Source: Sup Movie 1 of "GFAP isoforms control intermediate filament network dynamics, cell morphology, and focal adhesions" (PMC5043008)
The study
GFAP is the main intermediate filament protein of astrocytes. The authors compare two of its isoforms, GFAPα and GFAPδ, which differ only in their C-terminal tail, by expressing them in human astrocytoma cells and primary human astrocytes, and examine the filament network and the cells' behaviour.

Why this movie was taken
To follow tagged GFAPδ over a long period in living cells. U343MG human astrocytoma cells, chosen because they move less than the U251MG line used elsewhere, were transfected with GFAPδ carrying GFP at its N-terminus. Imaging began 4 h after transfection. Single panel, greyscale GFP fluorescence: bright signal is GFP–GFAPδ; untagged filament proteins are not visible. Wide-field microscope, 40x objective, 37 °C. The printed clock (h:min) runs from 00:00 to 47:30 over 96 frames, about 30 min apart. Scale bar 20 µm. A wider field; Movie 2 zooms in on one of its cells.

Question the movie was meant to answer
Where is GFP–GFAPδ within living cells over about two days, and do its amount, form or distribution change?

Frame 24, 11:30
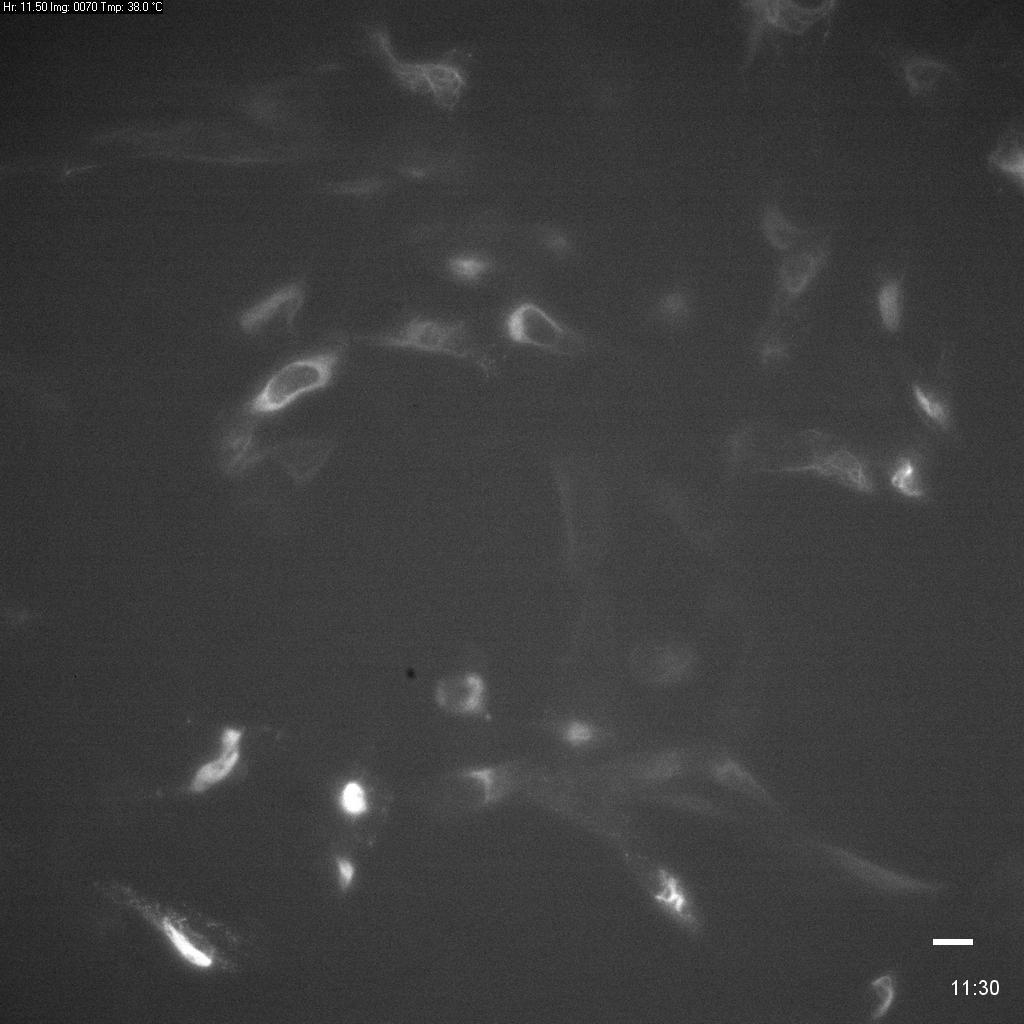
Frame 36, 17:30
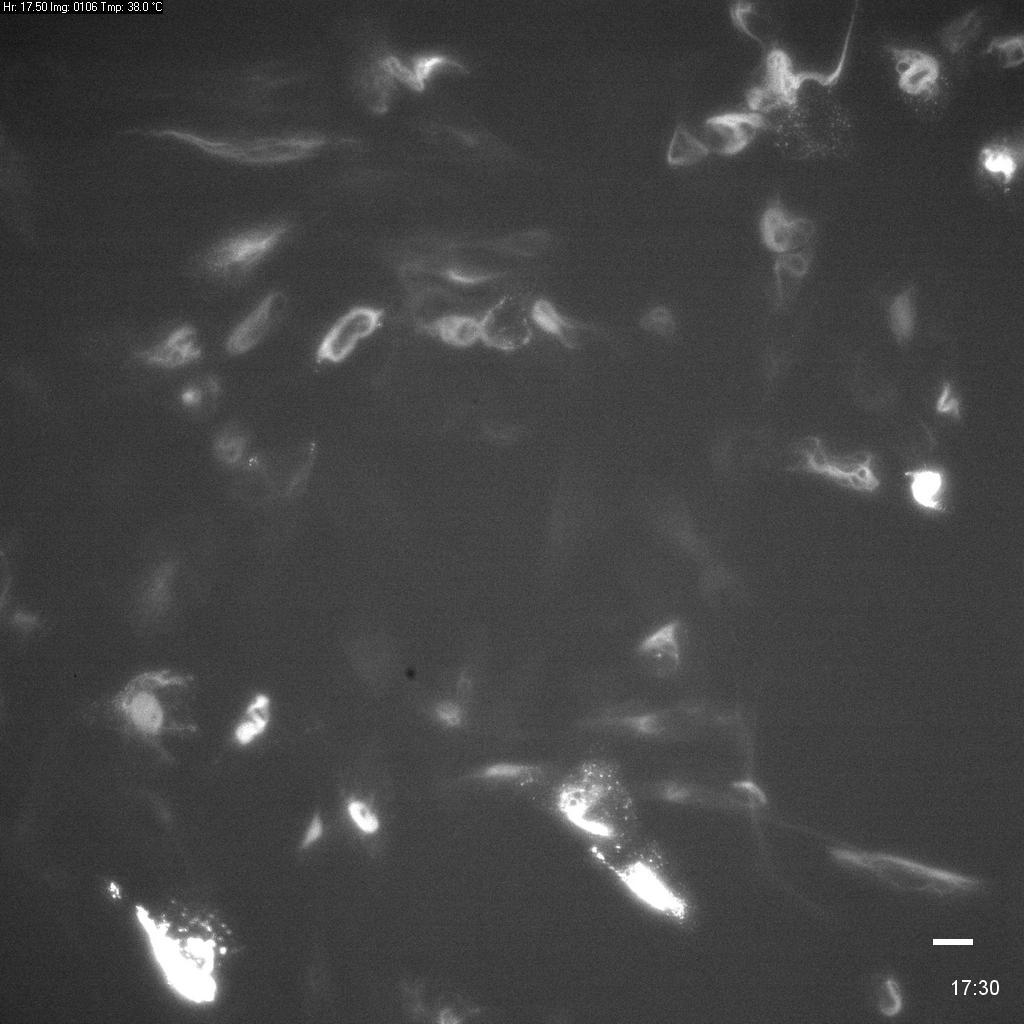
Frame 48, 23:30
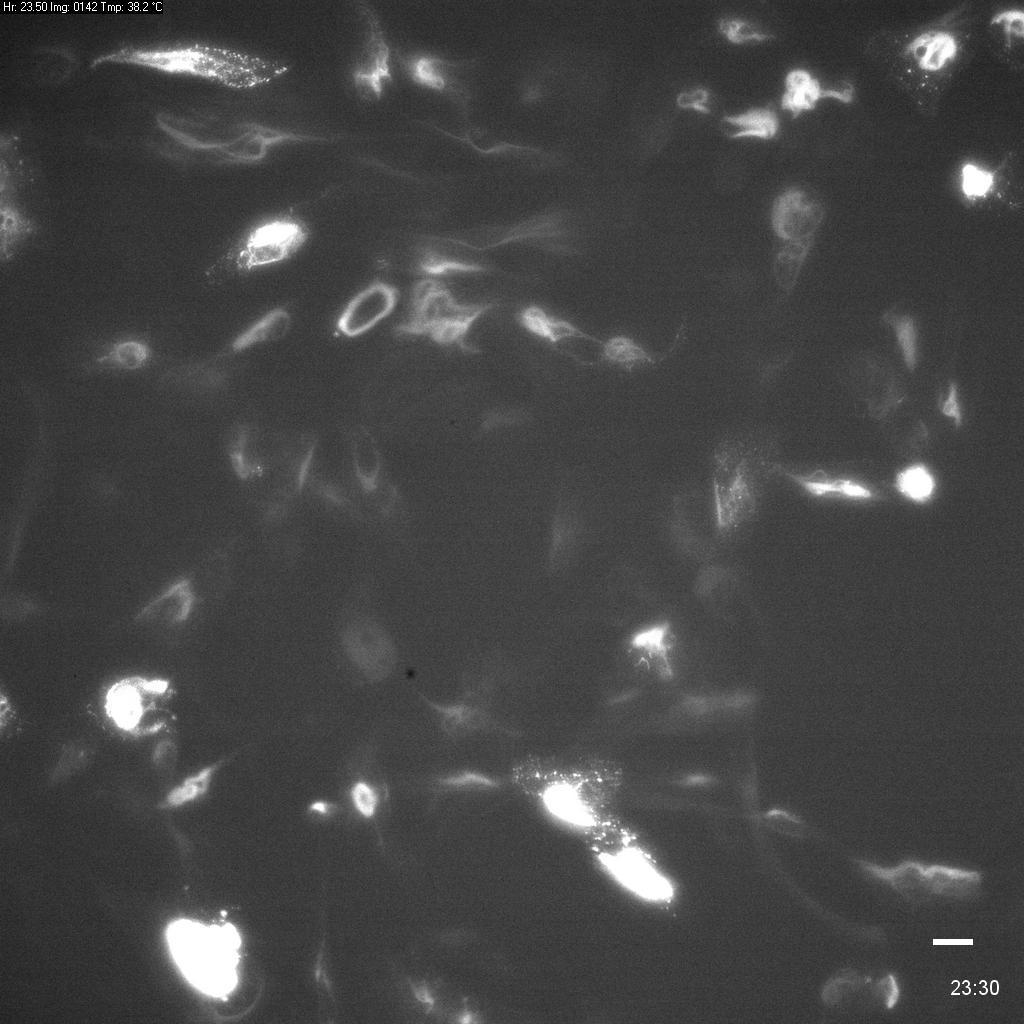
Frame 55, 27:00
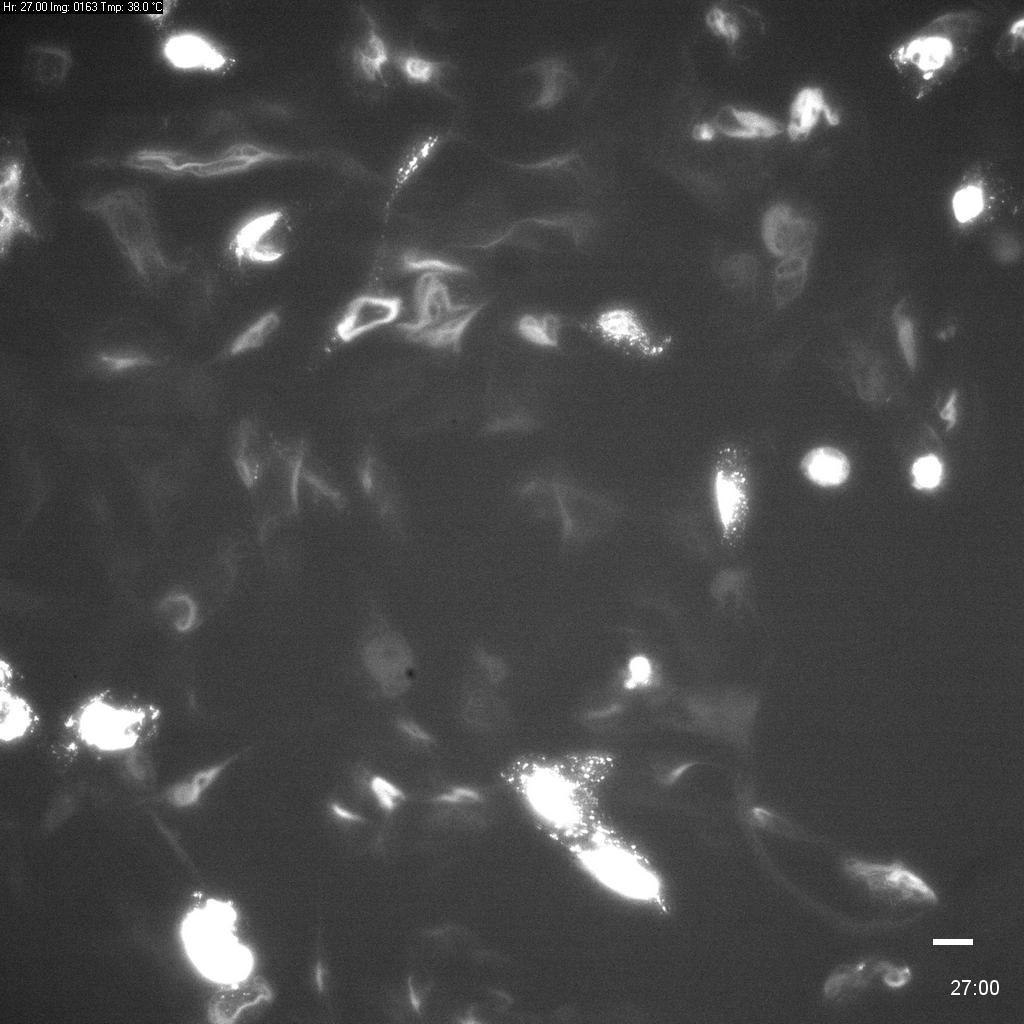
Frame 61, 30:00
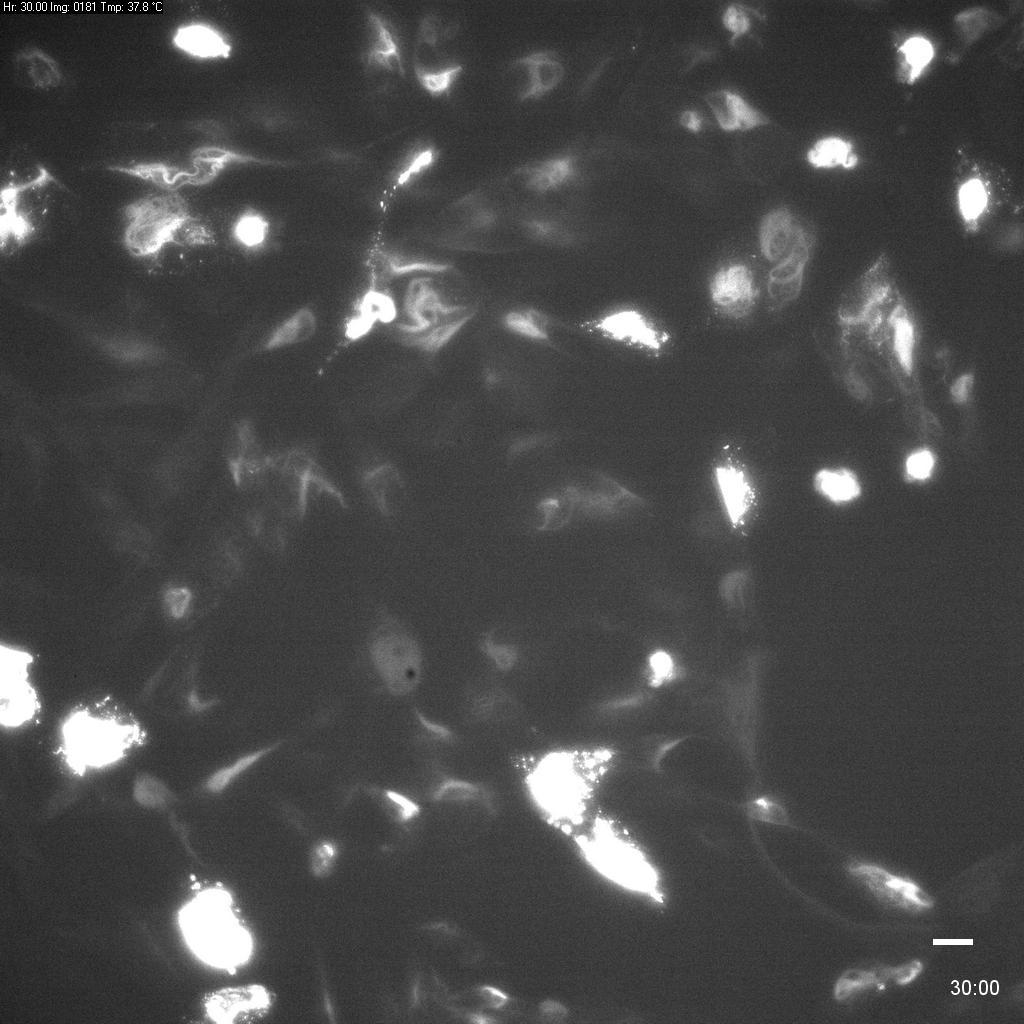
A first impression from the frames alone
The first condensed masses lose signal and open into a small ring while later cells keep brightening. Frames: the brightest early body is saturated from about 08:00 to 14:30. By 19:00-24:00 it is a smaller, dimmer ring with a dark centre, and afterwards only a small remnant. The neighbouring folded bundle also fades from about 20:00. Later expressers saturate over the same hours and the background looks steady, so a display rescale does not explain the fading. Knowledge: intermediate filament aggregates can be cleared by the proteasome or autophagy, and transient expression can fall. Inference: condensation may be partly reversible or cleared in these cells, which the notes' steady accumulate-and-condense account does not cover. Bleaching, focus drift or leakage from a dying cell could also produce it.

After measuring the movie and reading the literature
One folded filament clump stretched and faded
The first bright clump dims for a while but is never cleared; in one neighbouring cell a folded filament clump stretches into a spindle and loses about three quarters of its glow in a day while most other cells hold or gain theirs.

No cause can be tested in this recording: there is no bleaching standard, depth stack, inhibitor, viability dye or measure of synthesis. What remains is a description of two cells, and they behave differently.

The brightest early cell does not clear its mass. Clipped pixels fall from about 350 to 11 by frame 49, then climb again to 254 by frame 81. A hole shows as pixels leave saturation, so when it formed is unknown. The mass folds into a wedge and ends as a bright crescent or ring. The measured loss, about 35% of a clipped sum, is largely regained. Shape or depth change suffices, and the paper already describes the collapsed network as motile.

The neighbouring cell does fade. Its bundle folds by frames 29-39, then stretches into a spindle, while its summed signal falls by about 75%. Sharpness is unchanged to frame 77, by when two thirds is lost, and the surround gains too little to account for it. But 'opening' is too strong. Its half-maximum area shrinks rather than grows, and the bundle re-shortens around frames 67-73 while still dimming. The rate is uneven, with half-lives of about 12, 49 and 9 hours and then a pause. A third early cell lost about 45% and then brightened again, a warning that such sums can swing.

This fate is rare. In all 84 long automatic tracks, 4 end below half their peak and 68 keep at least 80%. Among 43 tracks that clearly saturated, this cell is the only one ending below half, although saturation can hide losses in the rest. The other three low tracks are faint, blurred or change identity.

The likeliest account, at about 45%, is that early expression declined and ordinary loss took over while the moving cell stretched its bundle. Bleaching is not excluded: 15 of 21 unsaturated tracks held above 90% over the main period of loss, but synthesis could mask bleaching there. Active clearance is untested.

The passages read and Figs 3 and 5 and Sup Figs 4 and 5 do not report this. The nearest paper opened shows drug-collapsed vimentin recovering after washout. What is left is one undrugged cell, too little for a rule. Following many mildly collapsed cells in depth with a photoconvertible tag and a bleaching standard would settle it.

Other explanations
1. Bleaching as main cause in D: about 20%. Against: of 21 never-clipped tracks spanning frames 36-57, 15 have ratios above 0.9 and only 2 fall to 0.64 or less; the loss is uneven. For: continued synthesis in other cells could mask bleaching, and the counter implies an exposure about every 10 min. Not excluded.
2. Defocus, tilt or depth change: about 15% for D. Against: sharpness unchanged to frame 77. For: softer at 82-96; B and A dim and recover. For A this, with shape change, is the leading account.
3. Spread into a thin network: about 10%. Against: the 36-80 px surround gains far less than the roughly 5 grey levels needed (my arithmetic). A wider spread is untested.
4. Active proteasomal or autophagic clearance: about 10%. Untested; nothing separates it from lower synthesis plus normal turnover.
5. Death or leakage: under 5% for D, which stays elongated and moving.
6. Display rescale or repeated frames: rejected.
7. Tracking swap: low for D and A, followed every one or two frames for most of the series.

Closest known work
PMC3376126 (opened by keyword), nearest: withaferin-induced perinuclear vimentin aggregates reverse 6-9 h after washout. Same: a collapsed type III network can re-extend. Different: drug, vimentin, fixed cells, many cells, no fluorescence loss. Left as new: one undrugged GFP-GFAPdelta cell whose folded bundle stretches and fades.
PMC6913036 (opened by keyword): suppressing GFAP makes Rosenthal fibres disappear in mice; GFAP turns over. Different: weeks, tissue.
PMC5043008 (opened, source): same cells, collapse only.
PMC5590178 (opened by keyword): mutant GFAP aggregates counted in zebrafish; no reversal found.
PMC11259701 (opened by keyword): GFAP oxidation and ubiquitination; no live reversal found.
PMC4574949 (not opened): lithium lowers GFAP in mice.
Memory only, not found by search: Mignot and colleagues 2007, live mutant GFP-GFAP aggregates that I recall could disappear; if so, prior art.

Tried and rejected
Halo around A as an unclipped proxy: too noisy. Nearest-component masks for A and B merged neighbours. D masks at frames 47-51 and 90-96 touch an edge or neighbour, so the aperture series replaced them. B track after frame 63 jumps. My earlier claims that D 'reopened' with its protein loss, and that heavily loaded masses stay condensed, are withdrawn: area and axis do not support the first, and clipping prevents testing the second.

